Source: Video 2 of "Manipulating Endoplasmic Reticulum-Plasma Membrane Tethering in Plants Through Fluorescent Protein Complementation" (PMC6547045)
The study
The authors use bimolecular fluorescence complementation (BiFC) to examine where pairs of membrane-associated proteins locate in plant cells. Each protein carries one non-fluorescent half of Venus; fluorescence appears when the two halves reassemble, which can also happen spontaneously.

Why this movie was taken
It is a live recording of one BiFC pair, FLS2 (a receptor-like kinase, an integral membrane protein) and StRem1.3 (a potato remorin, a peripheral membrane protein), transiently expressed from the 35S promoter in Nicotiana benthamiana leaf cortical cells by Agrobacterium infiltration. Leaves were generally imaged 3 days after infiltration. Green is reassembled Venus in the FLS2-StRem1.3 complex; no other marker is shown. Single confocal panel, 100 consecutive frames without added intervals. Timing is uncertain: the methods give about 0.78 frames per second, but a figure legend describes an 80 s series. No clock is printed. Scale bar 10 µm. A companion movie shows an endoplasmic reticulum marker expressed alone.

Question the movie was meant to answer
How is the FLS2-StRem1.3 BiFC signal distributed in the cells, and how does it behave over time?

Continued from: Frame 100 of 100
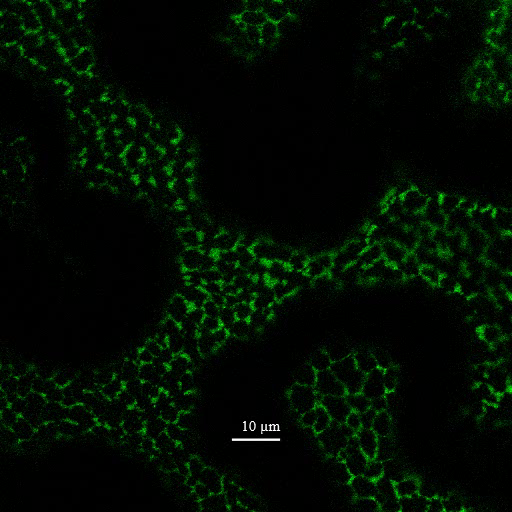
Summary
FLS2 is made in the endoplasmic reticulum (ER) and normally travels to the plasma membrane, whereas StRem1.3 is known to attach to that membrane's inner face from the cytosol. Venus reassembles where their tagged halves meet, and is then practically irreversible. Here the complex occupies an ER-like polygonal network, with open tubules in one lobe and shorter strands and cisterna-like patches in others.

From frame 1 to frame 100, about 80 s in the legend's timing or 127 s at 0.78 frames per second, the main junctions, meshes and patches stay in place; no part of the network shifts by more than about 0.1 µm. Venus bleaches considerably, probably by about two thirds, but even rises in brightness across all lobes around frames 6 to 18 and 70 to 77 partly hide this. Noise rises with them, so they are best explained by detector gain, not new complex. Cortical ER in other plant cells usually remodels within seconds, so the labelled membrane is probably anchored. Reassembled Venus could bridge FLS2 in the ER to remorin on the plasma membrane, holding FLS2 back and pinning the tubules. Low actomyosin activity in these particular cells is the main alternative.

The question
The movie answers the question partly. It is clear on visible distribution and motion: the FLS2–StRem1.3 signal forms an ER-like network with dark meshes, not an even plasma membrane sheet (frame 1), and the network is nearly immobile. Frames 1, 29, 59, 74 and 100 show the same open-lobe junctions, thick-sided ring and bright patch beside the neck; frames 72 to 76 show no rapid movement between neighbouring frames.

The companion movie of the ER marker alone shows thick strands shifting and meshes rearranging within tens of frames. Its local pattern falls to a median correlation of 0.72 over the series, against 0.98 here. Still ER is therefore not the rule in such leaves, which weakens the low-actomyosin alternative. The cells differ and the marker is in the ER lumen, so this does not prove that the pair causes the stillness. Related work reports that StRem1.3 BiFC with two integral tonoplast proteins trapped them in the ER and tethered ER to plasma membrane (PMC6662526), which makes bridging plausible. Without a plasma membrane marker, it remains inferred here. The signal also does not prove a natural interaction.

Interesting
First, bent strands and irregular patches in the dense lobes keep their shapes, although tension should straighten or round free membrane. They may be held locally by many tethers; I am moderately confident. Co-imaging an ER lumen marker and a native contact-site protein such as VAP27 or SYT1, with and without the pair, would test this.

Second, the meshes stay dark where plasma membrane should lie, at about 4% of tubule signal in one open mesh. The FLS2 half probably confines the complex to ER, but a dim surface pool could be missed; confidence is moderate. A plasma membrane marker, with electron microscopy of the gap width, would separate bridges from complexes wholly within the ER.

Third, bright patches remain more than twice as bright as adjoining tubules while both bleach. They could be sites where complexes are trapped, or thicker membrane through which complexes exchange freely; confidence is low. Photobleaching single patches would measure exchange, while comparing fusions with full-length Venus, or a reversible reporter, would test whether irreversible reassembly creates the trap.

